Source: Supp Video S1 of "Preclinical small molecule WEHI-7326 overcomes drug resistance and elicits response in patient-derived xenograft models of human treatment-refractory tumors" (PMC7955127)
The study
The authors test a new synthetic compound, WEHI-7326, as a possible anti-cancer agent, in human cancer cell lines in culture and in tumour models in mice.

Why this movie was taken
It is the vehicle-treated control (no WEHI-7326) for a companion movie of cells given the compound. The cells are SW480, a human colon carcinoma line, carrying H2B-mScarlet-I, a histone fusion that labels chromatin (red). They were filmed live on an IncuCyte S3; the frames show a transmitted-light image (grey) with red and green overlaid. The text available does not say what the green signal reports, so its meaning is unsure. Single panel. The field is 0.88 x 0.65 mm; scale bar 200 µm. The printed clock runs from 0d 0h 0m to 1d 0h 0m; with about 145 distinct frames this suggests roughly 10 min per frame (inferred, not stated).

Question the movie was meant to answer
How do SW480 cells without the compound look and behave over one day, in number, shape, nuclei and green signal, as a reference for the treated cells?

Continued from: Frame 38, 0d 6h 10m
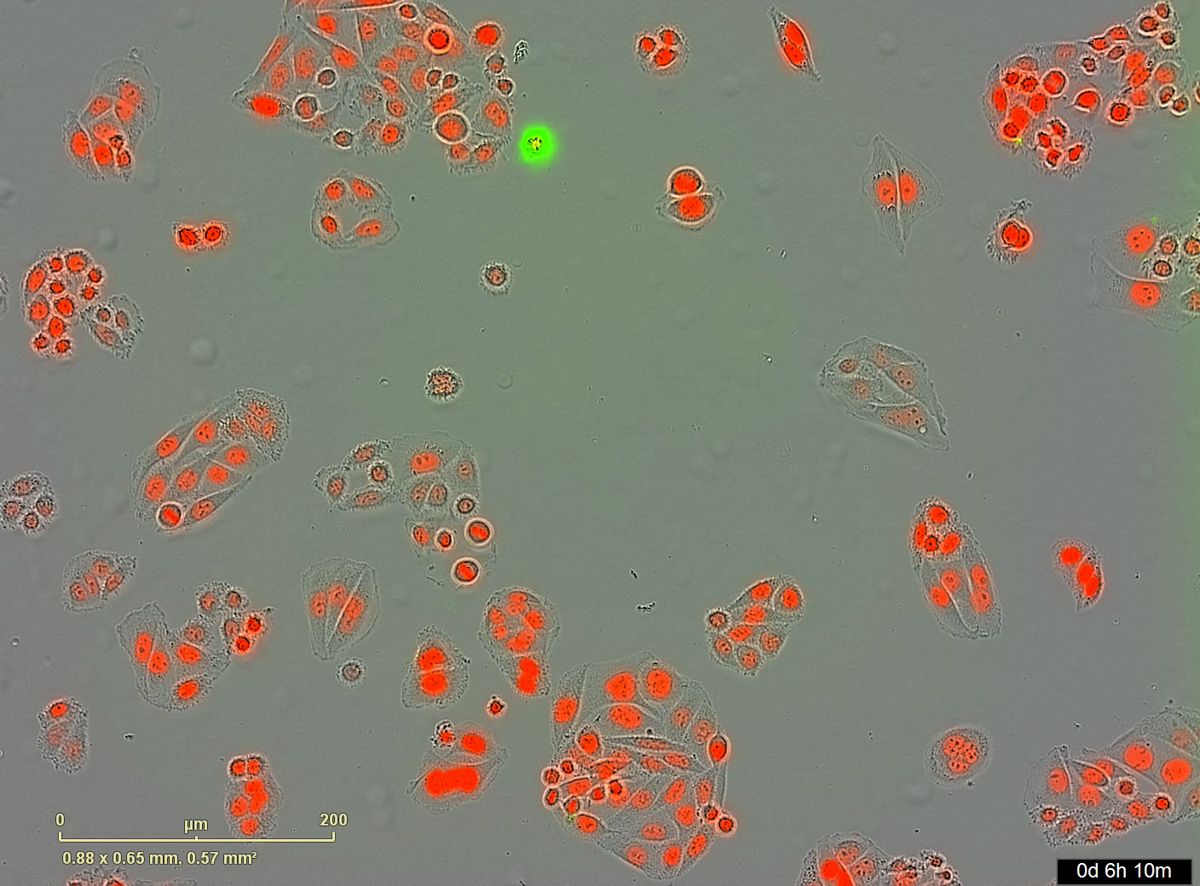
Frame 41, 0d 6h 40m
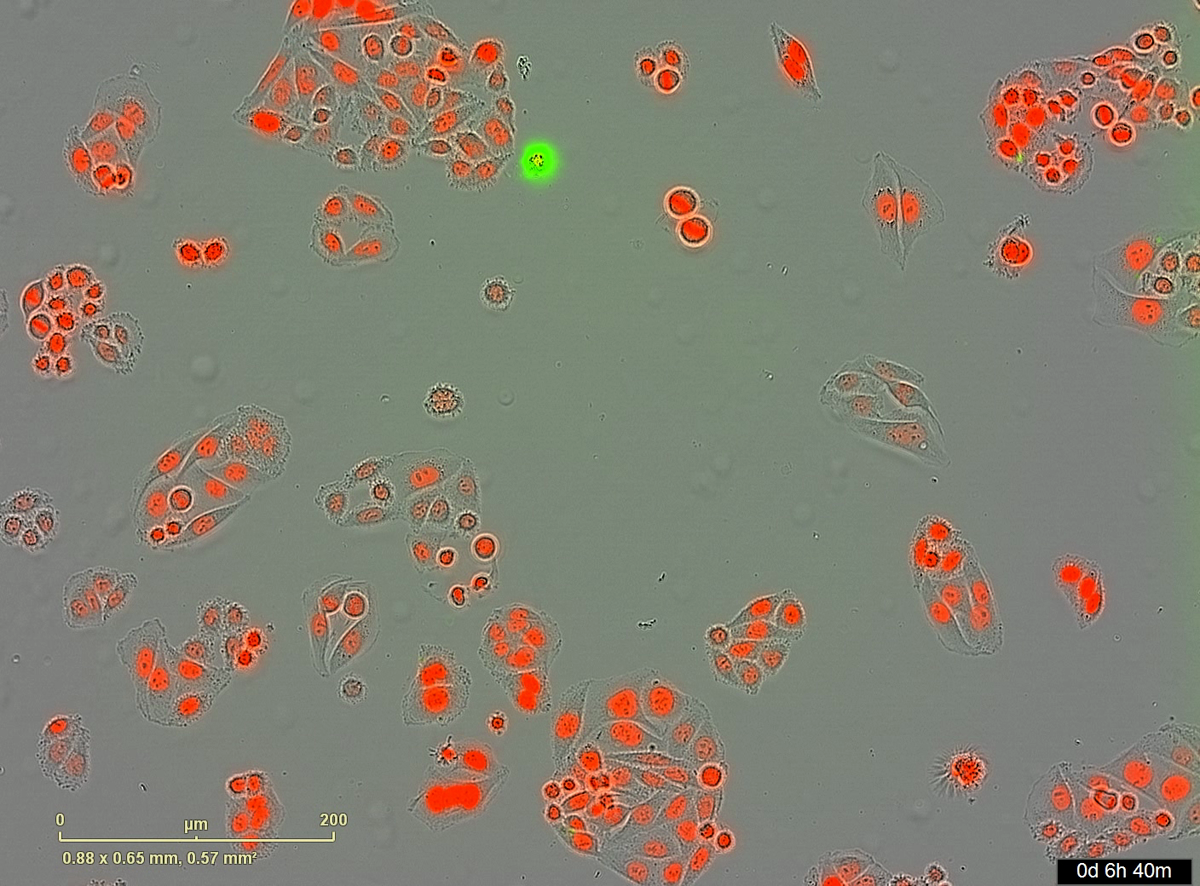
The SW480 cells keep exiting mitosis on individual schedules, even when neighbours align their chromosomes together. In the central colony, the lower plate-bearing cell becomes two small daughters by 6h30, while the upper one is still round at 6h40, perhaps because its checkpoint is not yet satisfied. The plate-bearing cell of the elongated left island divides within about 20 minutes. The large round cell in the upper island cleaves by about 6h20, roughly an hour after rounding, so its wait was a delay rather than an arrest.

New cells enter in turn: the lower cell of the isolated pair right of that island joins its rounded partner by 6h30, and a far-left cell has a plate by 6h40. A flat cell in the group below the central colony retracts, then rounds within about 20 minutes.

The isolated cell at lower right, with about four nuclei, contracts abruptly by 6h30, leaving radial retraction fibres. Its outline stays ragged and its H2B stays in several clumps with no plate, unlike the smooth spheres around it. A multinucleate cell attempting mitosis or an early collapse toward death would both fit.

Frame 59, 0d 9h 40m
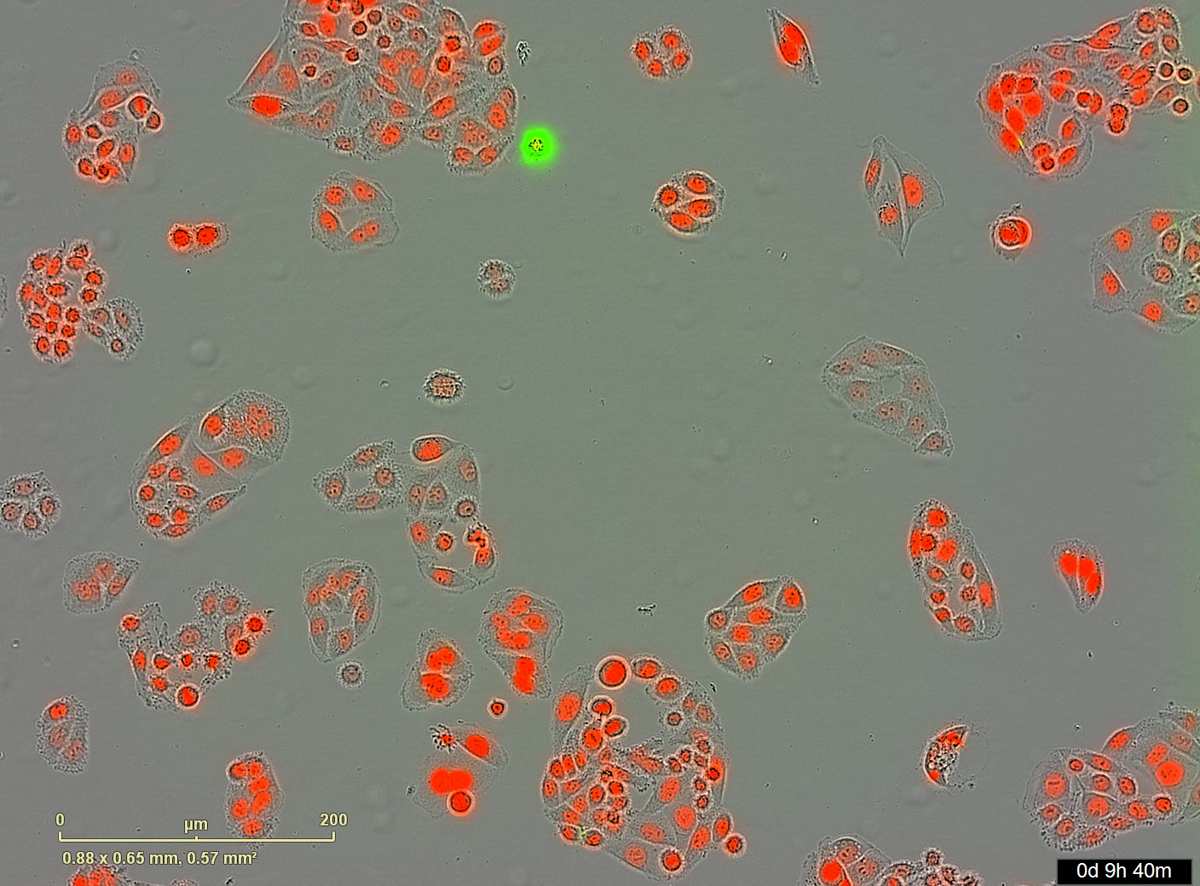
The untreated SW480 population keeps growing, but one mitosis is very slow and one cell degenerates. In the central colony, the upper plate-bearing cell, round since about 5h40, stays round with its chromosomes repeatedly seen as a plate until about 9h20, while its neighbours flatten. Near 9h30 it loses its round outline and blebs into irregular lobes carrying separate H2B masses. This is probably a late, violent cytokinesis after almost four hours, perhaps because a few chromosomes kept the checkpoint active, although death on leaving mitosis is not excluded.

Most others finish quickly: the rounded pair right of the upper island is four cells by 7h10, and in the group below the central colony all the flat cells divide within little more than an hour, giving about eight by 7h50. In the upper-right pair, one cell rounds by 8h10 and is two daughters by 8h50. In the lower-central island, large neighbours round up from about 8h, opening a gap as they pull off the substrate; two of the three have divided by 9h40.

The isolated lower-right cell never divides. Its H2B scatters into pieces by 6h50 and it becomes a vacuolated crescent by 7h10 that persists, so degeneration, perhaps after a failed mitosis, is likely.

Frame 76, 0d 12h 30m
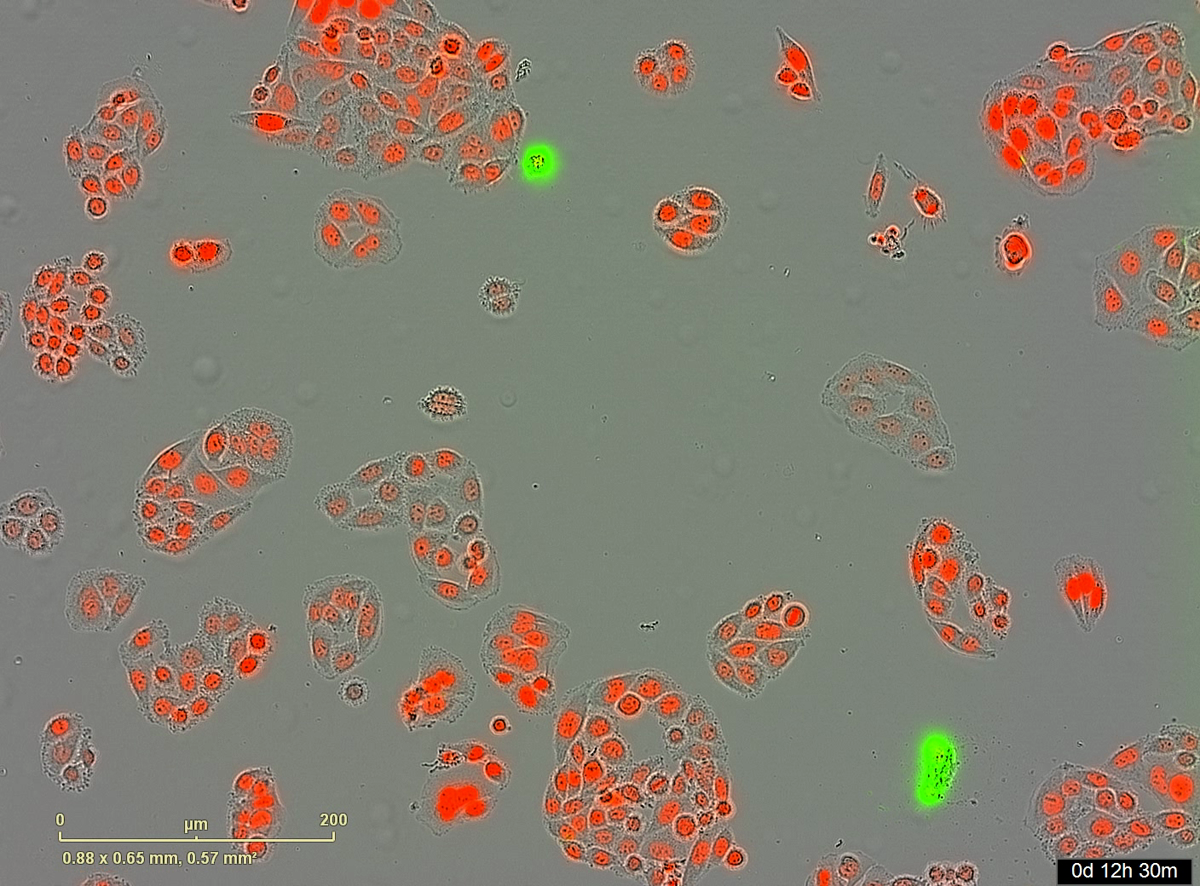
Untreated SW480 cells now show death alongside continuing division. The isolated, vacuolated lower-right cell swells smoothly around 10h30–10h40, still without green signal. By 10h50 its H2B signal is almost gone and green appears, strong by 11h. Swelling, loss of H2B and gain of green within one 10-minute interval suggest plasma-membrane rupture, with green perhaps a dye that enters dead cells, although the reporter is unidentified. In the spindle-shaped trio at upper right, a cell born from the division near 8h30–8h50 is flat at 11h20 and broken into small H2B-containing bodies by 11h30, probably apoptotic. These stay green-negative; their membranes may still exclude a dye.

In the central colony, the irregular mitotic body resolves into two small round cells by 10h40, supporting a delayed division. Below it, an H2B-rich cell rounds by 10h50 and breaks into ragged, H2B-bearing bodies near 12h10, cleavage or early death.

Other mitoses finish promptly: the right-central colony's rounded cell becomes two daughters between 10h10 and 10h40, and its neighbour then rounds and holds a metaphase plate at 12h30. The elongated right-hand colony gains a cluster of small cells by division at its edge, so growth still outpaces loss.

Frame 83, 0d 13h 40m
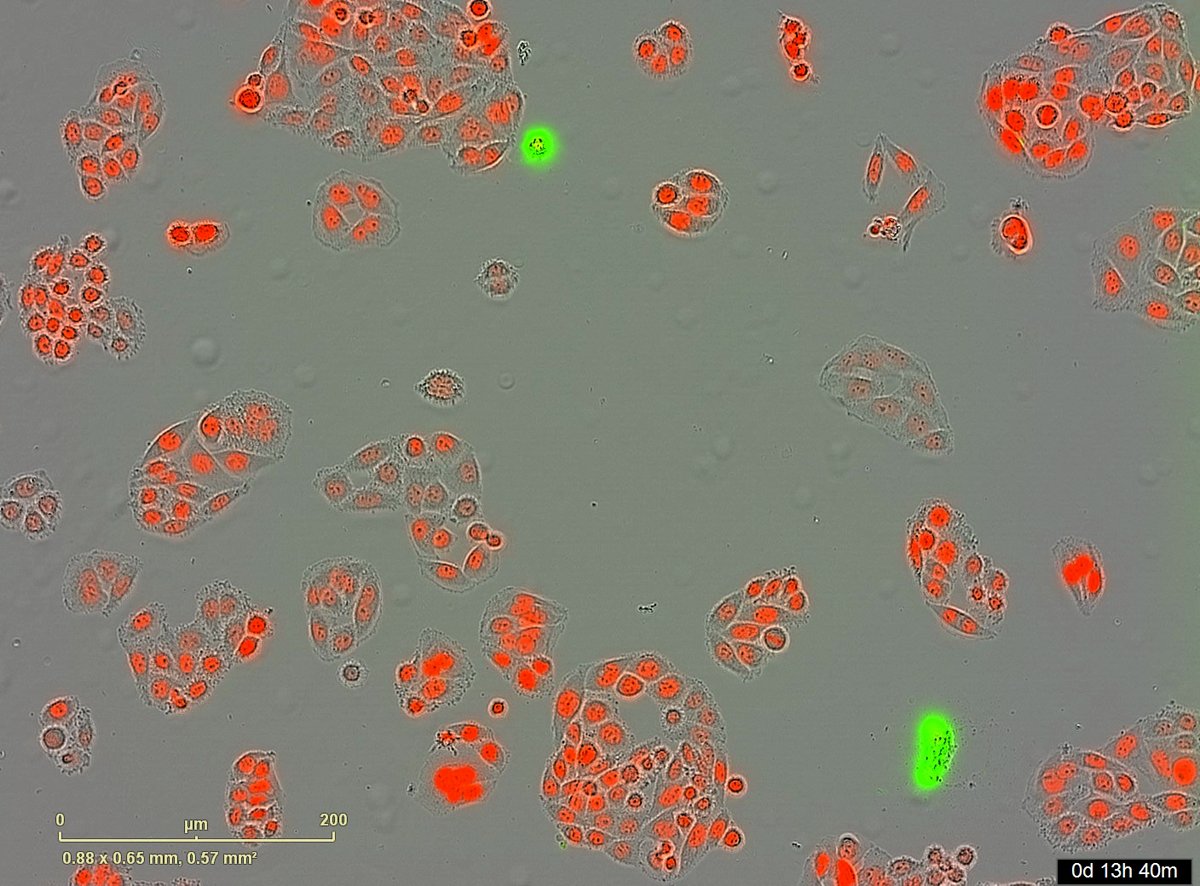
SW480 cells in this untreated culture are still dividing and re-adhering, with no new green-positive death. Beside the apoptotic-looking fragments at upper right, the rounded survivor divides by about 12h40. Its daughters are spread as spindles by 13h40, so a dying neighbour did not prevent division or respreading. The fragments remain green-negative more than two hours after breakup, so green does not simply follow fragmentation. Delayed membrane rupture remains a possible explanation.

The right-central colony's plate-bearing cell is two daughters by 12h50, and another cell there has its own plate at 13h40. In the upper-right colony, a large cell rounds near the end. At the upper island's left edge, a flat, elongated cell rounds by 12h50 and is still round at 13h40, with no plate resolved, so mitosis is possible but not shown. The bright spindle-shaped cell at the top also rounds by 12h50 and by 13h40 has split into H2B-bearing bodies, probably daughters.

In the small group below the central colony, the ragged bodies resolve into two round cells by 13h and then flatten, so they are probably daughters rebuilding adhesions. The giant cell with a lobed or multiple nucleus beneath them does not divide.

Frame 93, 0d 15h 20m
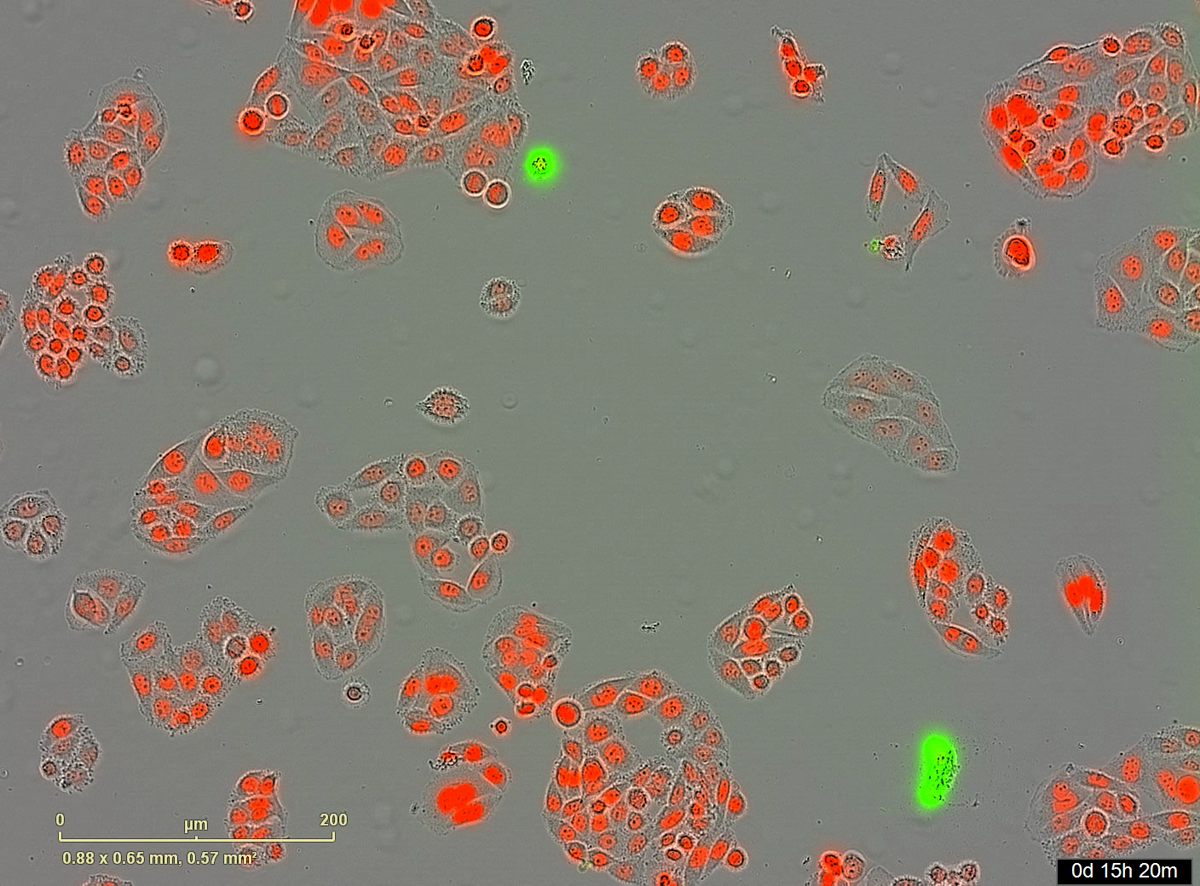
Dead SW480 fragments are now losing their membranes: at upper right, one apoptotic-looking body is swollen and H2B-positive but green-negative at 14h30, and by 14h40 it has lost its H2B signal and turned green, three hours after breakup. The body beside it keeps H2B and stays green-negative through 15h20. That order strengthens the idea that membranes stay sealed at first and later leak, body by body, admitting a dye, although the reporter is unidentified. The nearby spindle-shaped cells remain spread and green-negative.

Division still dominates. In the compact colony beside the lower-central island, one cell rounds by 14h10 and leaves smaller bodies by 14h30; another rounds by 14h50 and is two daughters by 15h20. The large sphere in the upper-right colony is replaced by small round cells, probably its daughters. At the lower-central island's edge, an elongated cell rounds by 14h50 and has not cleaved after 30 minutes.

Other rounding is less clear. Two neighbours at the upper island's lower edge round near 14h and 14h40, and that island's left-edge cell is still round after about 2.5 hours. None shows a metaphase plate, so slow mitosis and weak attachment both fit. The left-edge cell's flat neighbour rounds by 15h20. The giant cell still does not divide.

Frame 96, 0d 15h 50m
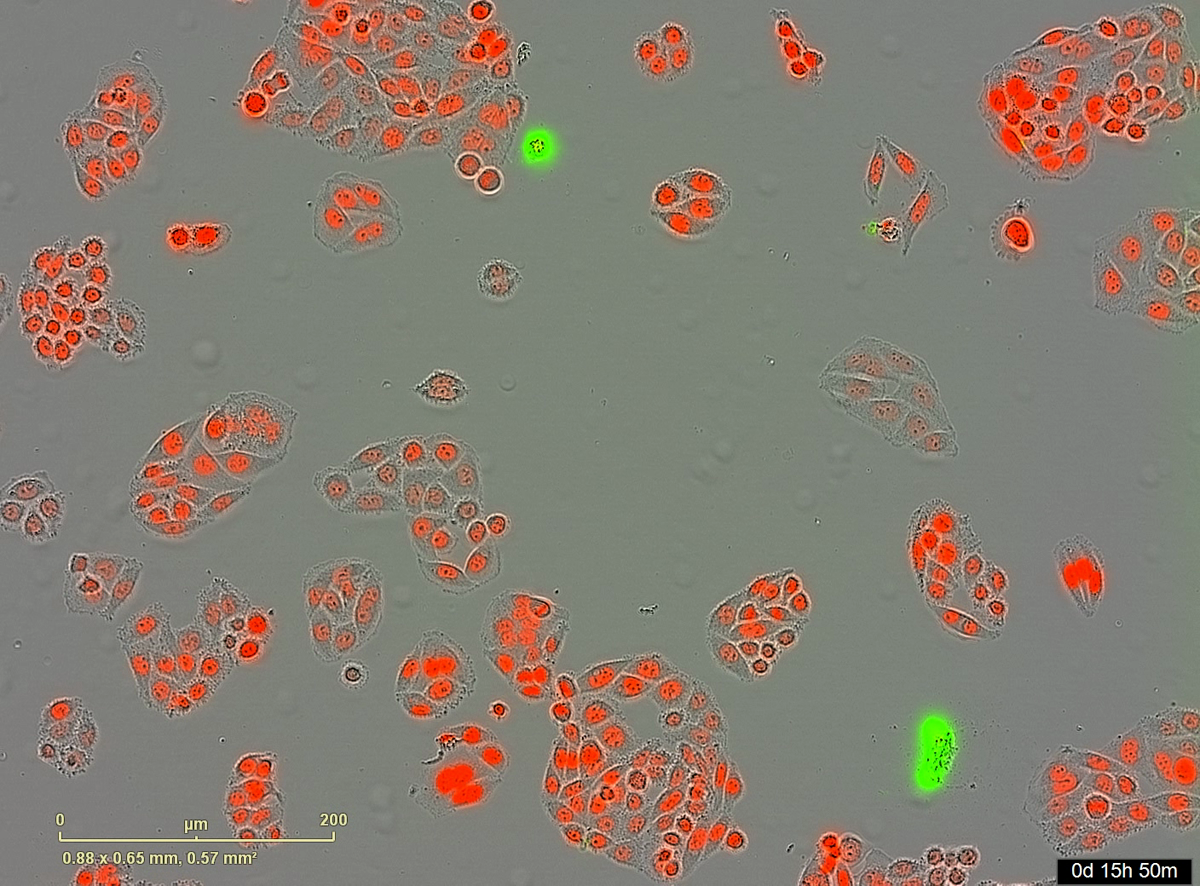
SW480 cells complete several mitoses here, each running from rounding to cleavage in under an hour. At the lower-central island's edge, the cell that rounded by 14h50 is still a single sphere at 15h30 and two daughters by 15h40, a rounded phase of about 50 minutes that fits checkpoint release once chromosomes are attached. In the small left-hand colony, a retracting cell is fully round at 15h30 and two small cells by 15h50, faster than that. The pale round cell in the lower-left colony cleaves by 15h30. In the compact colony beside the lower-central island, another cell rounds and has a metaphase plate at 15h50.

At the upper island's left edge, the paler of the two spheres shows a plate at 15h30 and becomes two cells by 15h50. The brighter sphere beside it stays round without one, as do the two at that island's lower edge, so these three need not be following the same course.

The giant cell still does not divide, and a ragged body beside it, present since the start, extends a thin process, possibly a dead cell's remnant. No new cell turns green.

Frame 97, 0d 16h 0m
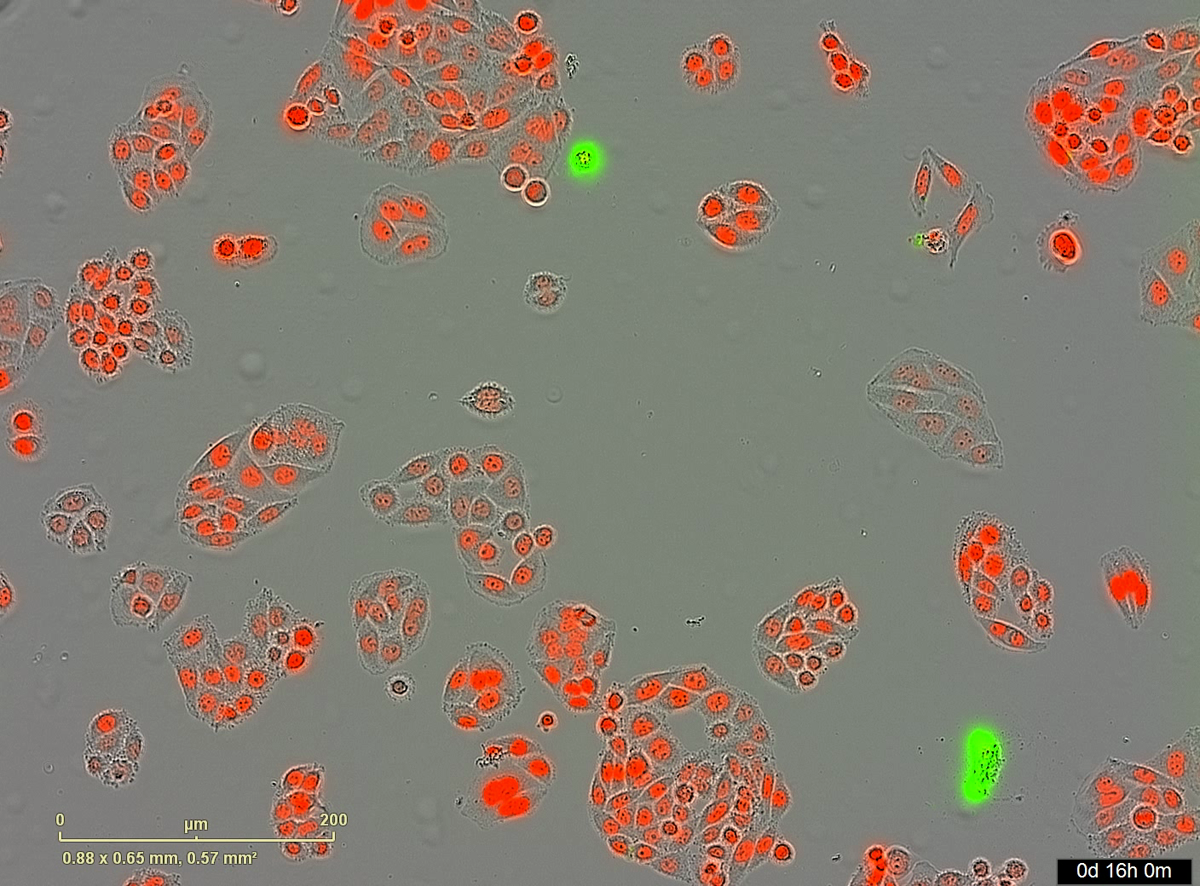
One SW480 cell separates its chromosomes in these 10 minutes, and the rest of the culture changes little. In the compact colony beside the lower-central island, the cell with a metaphase plate at 15h50 has two separate H2B masses by 16h, so anaphase took no more than one frame, as in the earlier divisions. The new pair at the upper island's left edge moves apart but has not yet flattened, so respreading again lags behind cleavage. That edge's brighter sphere and the two at the island's lower edge remain round and undivided. They may be in a slow mitosis or simply poorly attached, since no plate is resolved in them.

The ragged body beside the giant cell draws in its thin process and again looks like a cluster of small dark beads around an H2B-positive core. It has had this fluctuating outline since the start without progressing, so loosely attached remains of a dead cell, shifted by neighbours or the medium, fit better than active apoptotic blebbing. It remains green-negative. The giant cell stays spread. The colonies newly visible at the left come from a stage shift, not from growth or migration. No new green-positive death is evident.

